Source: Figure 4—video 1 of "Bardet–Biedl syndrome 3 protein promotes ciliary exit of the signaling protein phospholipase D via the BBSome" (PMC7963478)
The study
The authors work with the green alga Chlamydomonas reinhardtii. They study BBS3, a small Arf-like GTPase, and the BBSome, a protein complex that links certain signaling proteins to intraflagellar transport (IFT) trains, which run along cilia in both directions. They ask how the two behave at and inside cilia.

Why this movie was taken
It shows wild-type BBS3 with YFP fused to its C-terminus, expressed in the wild-type strain CC-125, filmed live by total internal reflection fluorescence (TIRF) microscopy with a 100x/1.49 NA objective. It is the counterpart of a movie of BBS3 carrying the A73L mutation, which locks it in the GTP-bound form. There is one greyscale panel; brightness reports YFP fluorescence. Recorded at about 15 frames per second and played in real time. No clock, scale bar or labels are printed in the frames seen. The caption says cilia are filmed; the frames do not mark which structure is which.

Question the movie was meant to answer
Where is the BBS3::YFP signal in the cilia, and does it move along them, and if so how?

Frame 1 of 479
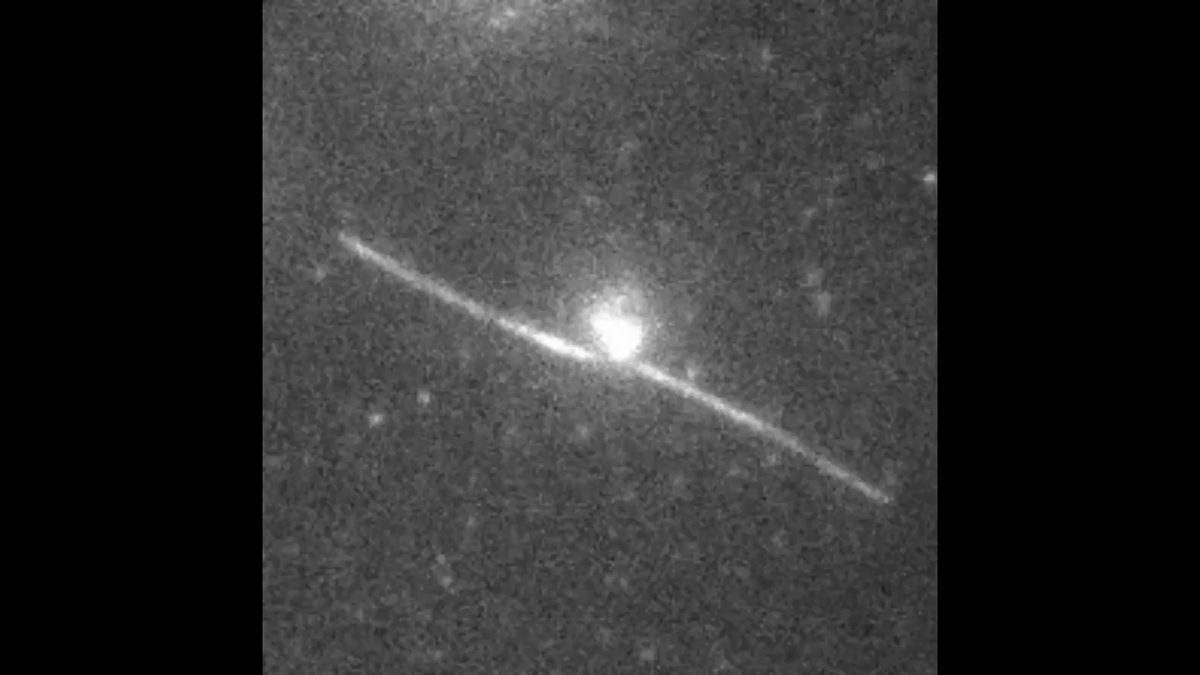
A Chlamydomonas cell appears to be holding its two cilia flat against the glass, pointing in opposite directions, as these algae do when they adhere and glide. Each cilium is a microtubule axoneme wrapped in membrane. From other work, kinesin-2 carries IFT trains to the tip at roughly 2 µm/s and dynein-1b returns them somewhat faster. BBSomes ride some trains and help remove membrane-associated signaling proteins such as phospholipase D. BBS3 cycles between GDP and GTP; GTP-bound Arf-like proteins generally associate with membrane, and BBS3 can recruit the BBSome there. The movie asks whether wild-type BBS3 rides with trains, diffuses along the membrane, or stays put.

In this frame BBS3::YFP already occupies both cilia along their whole visible length, as a nearly continuous signal rather than a few isolated spots. It is brighter near the cell, with a strong patch in the proximal part of one cilium, and weaker toward the tips. That patch could be a local pool or clustered molecules, but closer contact with the glass would also brighten it in TIRF. The saturated spot between the cilia is probably the cell apex and basal body region, perhaps with chlorophyll autofluorescence. One frame cannot show movement.

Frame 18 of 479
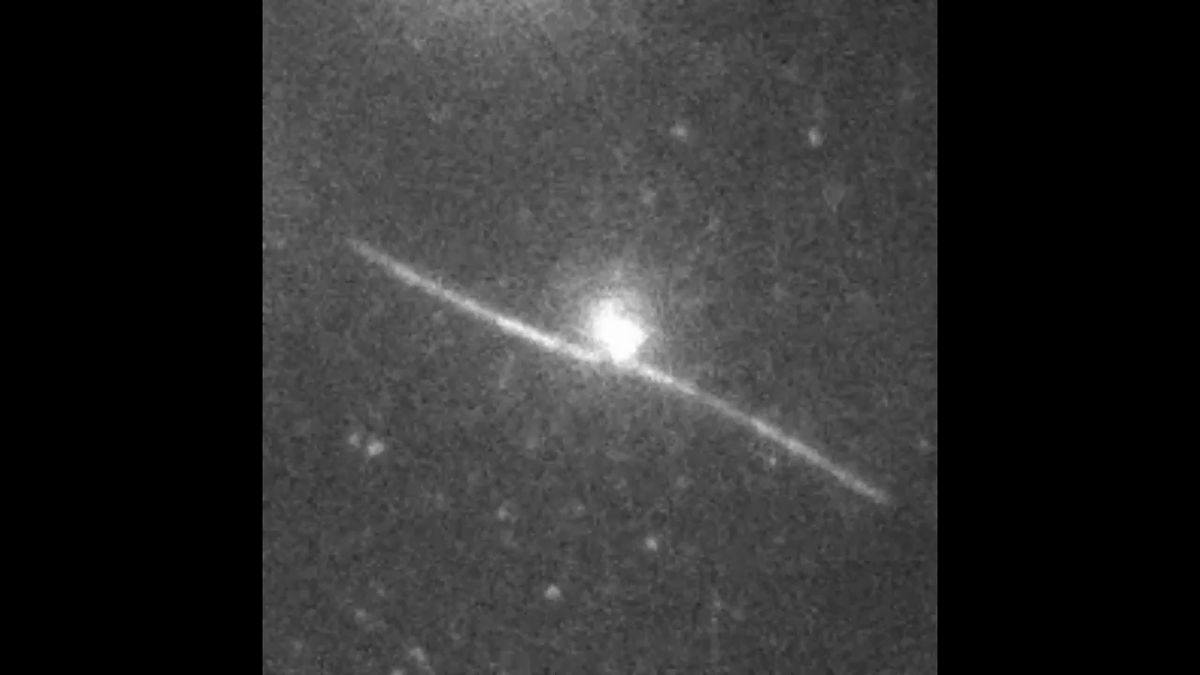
BBS3::YFP is being redistributed within the cilia on a sub-second timescale, while the cell stays attached and its cilia hold their position. Over about 0.6 s the single proximal patch from the first frame spreads into a longer, uneven stretch, and a new bright segment appears around the middle of the opposite cilium and beyond, past a dimmer gap. The compact patch was therefore not a fixed BBS3 pool, although the proximal half of each cilium remains the brighter one on average.

Two processes could produce this: BBS3 diffusing inside the cilium, and BBS3 riding IFT trains. A train at 2 µm/s would travel only about a tenth of a typical cilium in this time, so it could not have carried BBS3 from the cell to the new segment. No single spot can be followed at constant speed, and the continuous signal suggests that much of the BBS3 is probably not on trains.

One ciliary tip also dims near the end; BBS3 may have left it, or the tip may have lifted slightly out of the TIRF field.

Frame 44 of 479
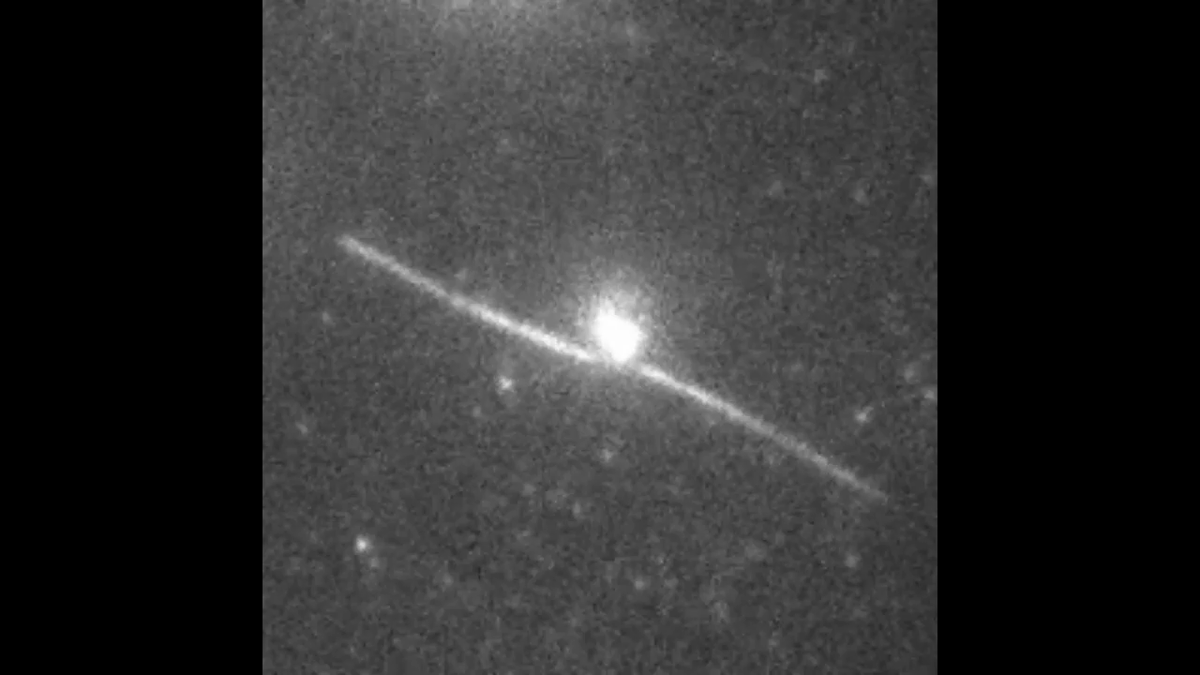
BBS3::YFP keeps a steady overall distribution in the cilia while local concentrations form and disperse within it. Over about 0.9 s both cilia stay continuously labelled and brighter toward the cell, but the mid-to-distal segment seen in one cilium has faded back into that gradient. In the opposite cilium, brief spots stand out in the middle and distal parts, most of them gone within about 0.1 s.

Clustered BBS3 riding IFT trains or chance fluctuations in a diffusing pool could each produce such spots. They do not line up into one path at train speed, and a train would need to stay visible for much longer than this to cross even a micrometre, so directed transport is not shown here, though a diffuse pool could hide trains. The lasting proximal bias could come from more BBS3 near the cell or from closer contact with the glass.

The tip that had dimmed is bright again and reaches slightly farther, which probably reflects small movements in and out of the TIRF field more than loss of BBS3.

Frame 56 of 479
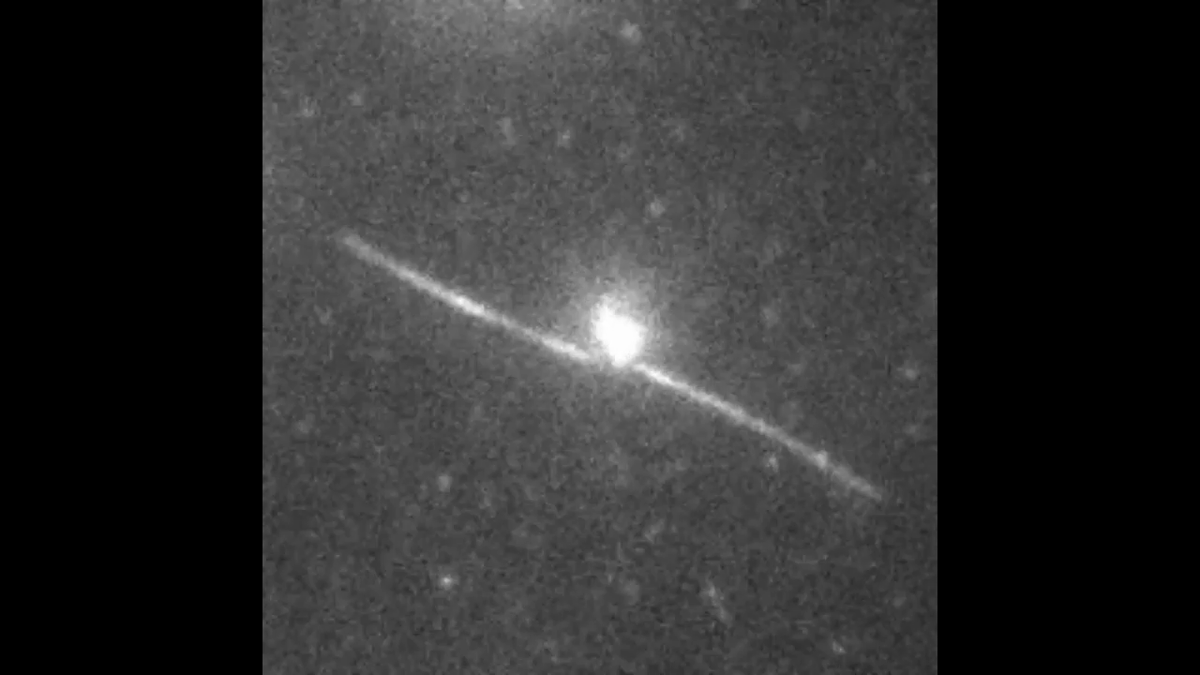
BBS3::YFP keeps rearranging locally inside the cilia, while both remain labelled along their length and the cell stays attached. Over about 0.4 s, the proximal excess in one cilium disappears: the first few micrometres dim, and a brighter concentration about 2 µm long stands out near mid-cilium in the last 0.1 s or so.

At about 2 µm/s, an IFT train would need more than 2 s to reach mid-cilium, so this concentration did not travel from the base on a train. It more likely gathered from BBS3 already nearby. The dimming beside the cell and the brightening farther out happen together and very fast, which fits exchange within a freely diffusing pool better than a motor-driven step.

The opposite cilium gains a small distal spot only at the end. Similar specks come and go outside the cilia, so some of the brief spots noted earlier may not be ciliary BBS3 clusters. A mobile pool, perhaps with some BBS3 on trains, remains the most likely reading.

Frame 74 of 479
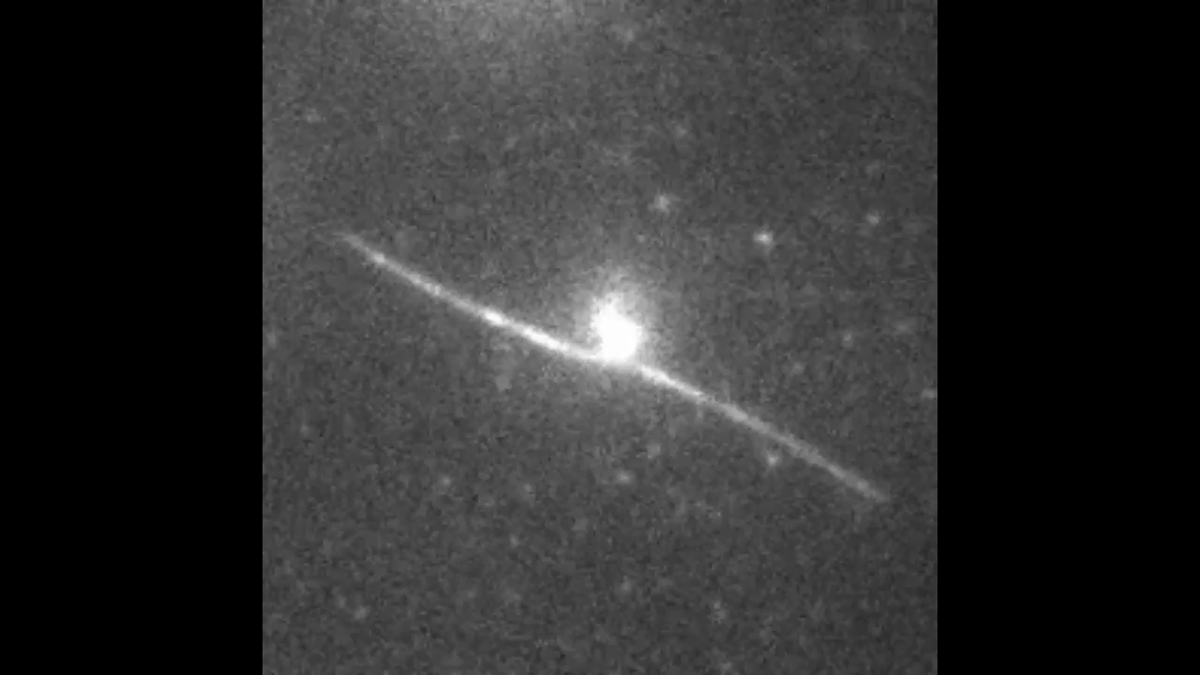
BBS3::YFP continues to gather and disperse inside the cilia within tenths of a second, without building up at the base or the tip. The mid-cilium concentration from the last note lasts about another 0.2 s and perhaps edges toward the base. The signal along that cilium then evens out, and about 0.3 s later a compact spot stands out closer to the cell, with a bright proximal stretch behind it.

A retrograde IFT train carrying BBS3, at roughly 3 µm/s in other work (PMC5703605), would cover only about half a micrometre while the concentration is visible, less than its own length, so the small shift cannot identify a train. The later spot is separated from it by several images in which the cilium is even, so there is no path joining the two. Local fluctuations in a mobile pool, on the membrane or in the ciliary matrix, explain the sequence more simply.

In the opposite cilium, the distal spot is gone within about 0.1 s while the continuous signal remains, so a short-lived cluster or a speck drifting past is more likely than a fixed BBS3 site.

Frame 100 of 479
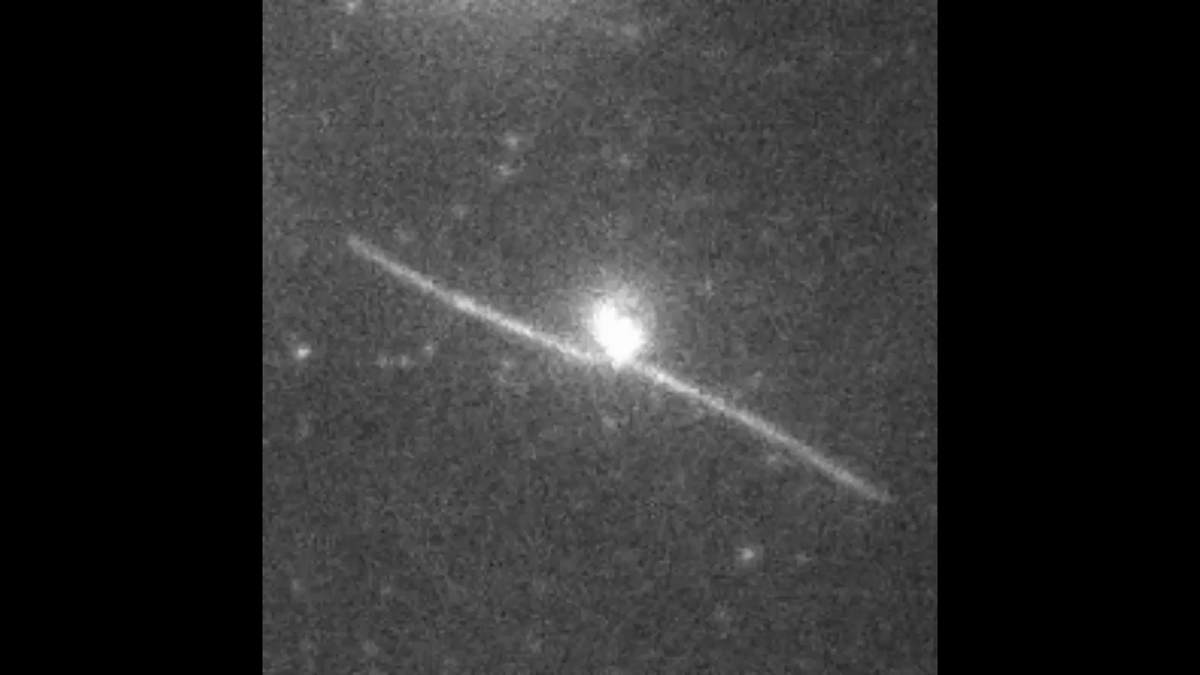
BBS3::YFP evens out along one cilium, where its proximal excess weakens over about 0.9 s. The compact spot from the last note is lost within about 0.1 s. The remaining proximal concentration lies close to the base for roughly another 0.3 s, then fades, leaving a more uniform cilium with a modest bright segment near mid-length by the end.

BBS3 diffusing inside the cilium would smooth the signal this way, and some may have returned to the cell body by diffusion or on retrograde trains. The spot could have moved baseward into the proximal stretch, but that stretch was already bright, so its path cannot be separated. A change in contact with the glass could also contribute, although the cilium barely shifts.

In the opposite cilium, brief spots appear near and beyond mid-length and disappear within about 0.1 to 0.2 s, while the continuous signal persists. A largely mobile pool still fits best; steady train movement remains unproven.

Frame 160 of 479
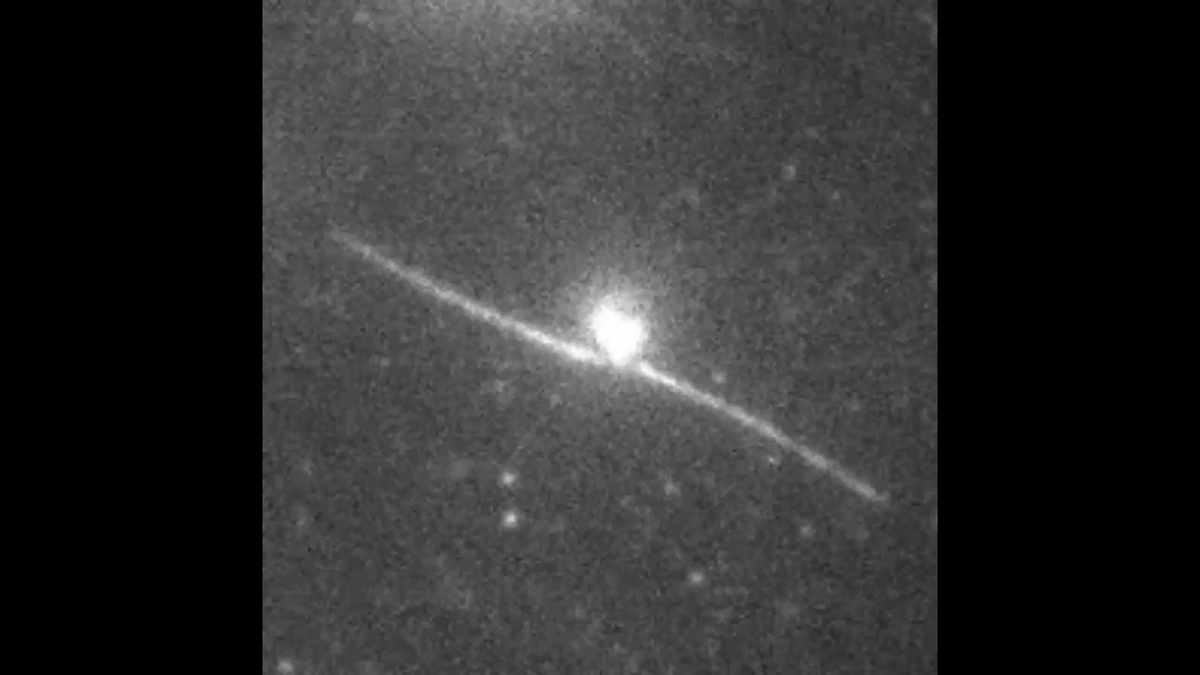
BBS3::YFP stays fairly even along the cilium that had lost its proximal excess, and regains only a weak proximal bias near the end of these 2 s. The stretch next to the cell holds at about 15% below its level in the first seconds, while the same stretch of the opposite cilium does not fall, so this is not simply bleaching. Some BBS3 may have moved outward or returned to the cell body, or that cilium may sit slightly farther from the glass near its base.

In the opposite cilium, BBS3 gathers at one site a little short of mid-length after about 1.2 s and stays there for roughly 0.4 s before fading in place. A moving IFT train would have travelled about 0.8 µm outward or over 1 µm inward in that time, so this looks like a short-lived held cluster, a stalled train or a particle over the cilium. The broader bright stretch that then appears on its cell-facing side lasts only an instant and is better read as a separate fluctuation than as baseward transport.

The first cilium's dim tip reaches slightly farther at the end, probably by settling nearer the glass rather than growing.

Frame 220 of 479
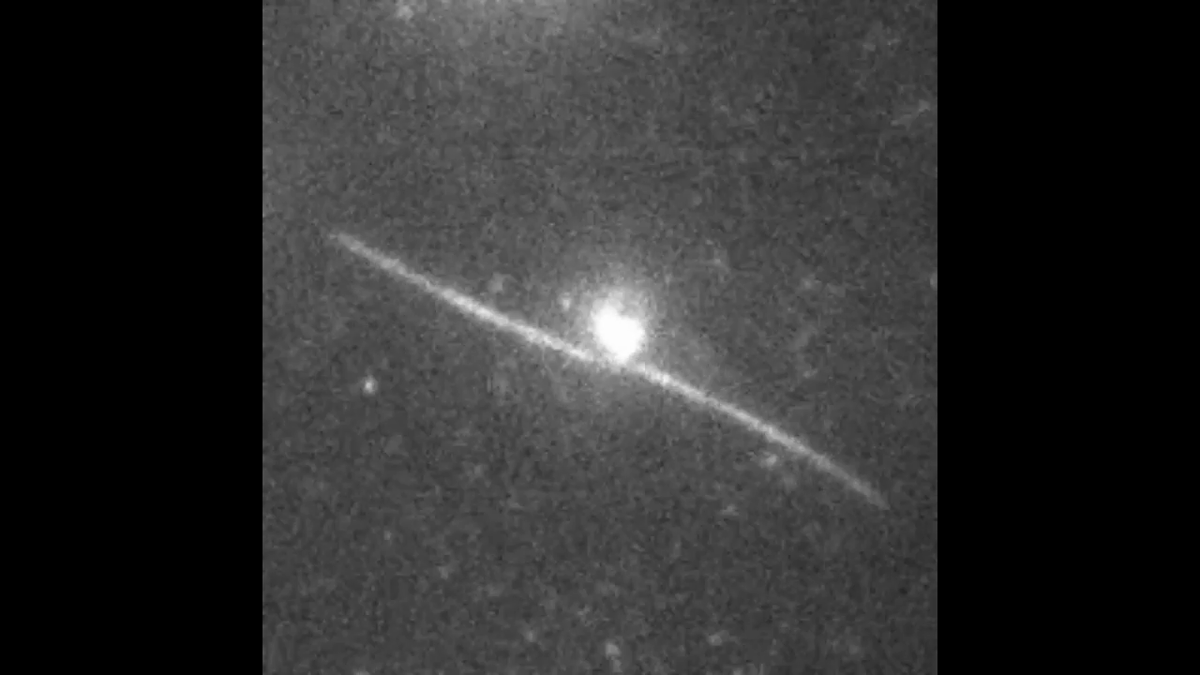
BBS3::YFP goes on redistributing within both cilia over these 2 s, with no lasting accumulation or loss. In one cilium BBS3 is modestly concentrated near the cell for most of the interval, and in the very last image that stretch dims while a segment near mid-length stands out. The change takes only about 0.07 s and spans some 3 µm. A train at 2 µm/s would cover little more than 0.1 µm in that time, so no motor carried the proximal pool outward. Local concentrations thinning and gathering independently in a fast-moving pool is more likely, with altered contact with the glass as a minor alternative.

In the opposite cilium, BBS3 brightens near mid-length several times, each time only briefly, with the stretch beside the cell brightening in between. The jumps between these places are again far faster than a retrograde train, and the mid-length site recurs without anything travelling to it. A mobile pool, on the membrane or soluble, fits best, though it could hide some BBS3 on trains.

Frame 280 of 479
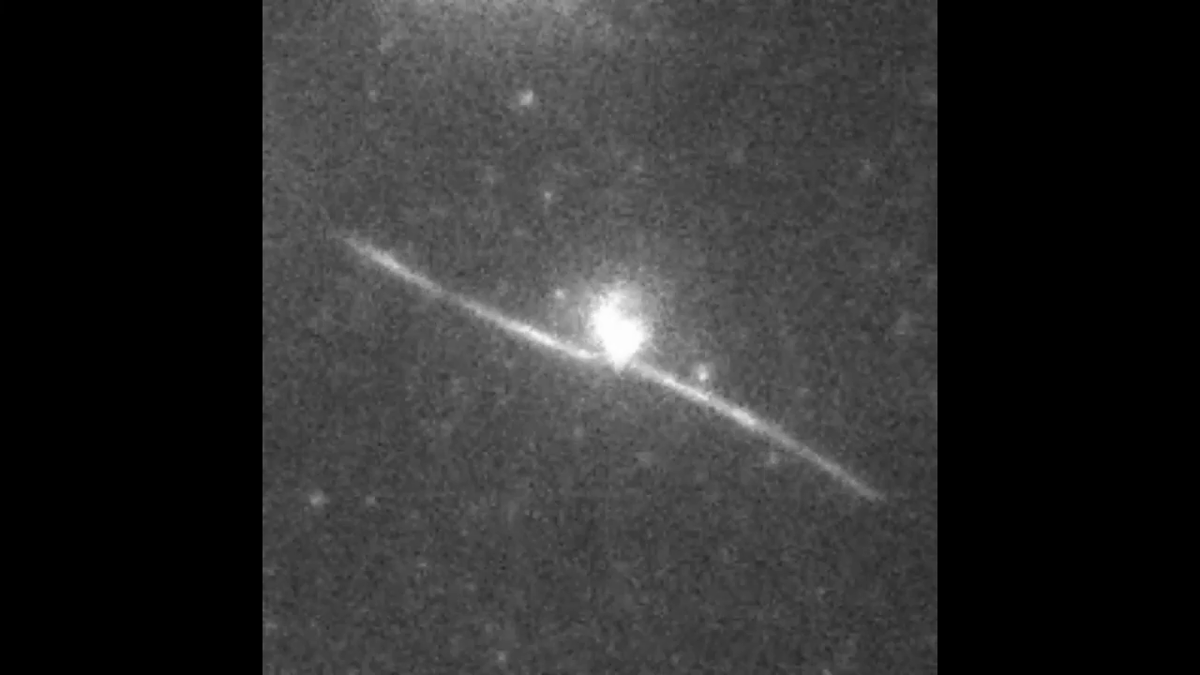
BBS3::YFP keeps forming short-lived concentrations within a continuous ciliary pool over these 2 s, and most of a second is marked by a bright spot that stays in place about three-quarters of the way out along one cilium. It appears abruptly, keeps its position to within a few tens of nanometres for about 0.7 s, and vanishes just as abruptly. It lies about 0.3 µm to one side of the cilium's axis, so it is more likely a particle touching the side of the cilium or the glass beside it than BBS3 on a paused train. Another speck stays fixed just beside this cilium throughout, showing that particles do stick to the glass here. The pool in this cilium also becomes more even, losing much of its proximal excess in the second half of the interval.

In the opposite cilium, a concentration near mid-length is followed about 0.5 s later by a bright stretch nearer the cell. Joining them would need roughly 5 µm/s, above the usual retrograde speed, and the mid-length site brightens again in between. Separate fluctuations in a mobile pool are the simpler reading, with trains not excluded.

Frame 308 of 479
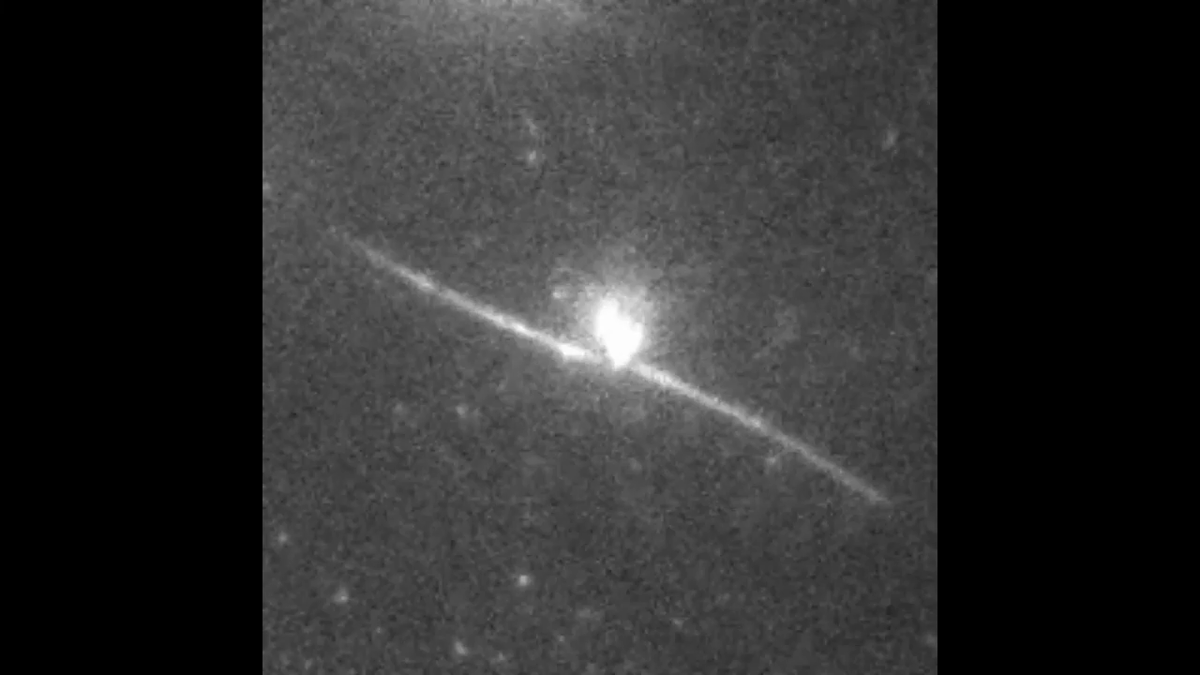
BBS3::YFP loses its distal excess in one cilium within about 0.2 s, and a bright spot then appears near the base of that cilium and stays. The spot sits about 1 µm from where the cilium emerges. It switches on within one image, keeps its place to about 0.1 µm, and is still there about 0.6 s later. An IFT train at 2 µm/s would have moved more than 1 µm. The spot lies about 0.25 µm to one side of the ciliary axis, so a particle touching the cilium explains it better than BBS3 held on a stalled or assembling train; a membrane patch is possible but less likely. Brief specks of similar brightness settle and disappear on the glass nearby.

In the opposite cilium, the pool regains a proximal bias, with a bright stretch beside the cell for about 0.2 s. A mid-length concentration appears roughly 0.3 s later; joining the two would need far more than IFT speed. Separate fluctuations in the mobile BBS3 pool are more likely, and directed transport is still not shown.

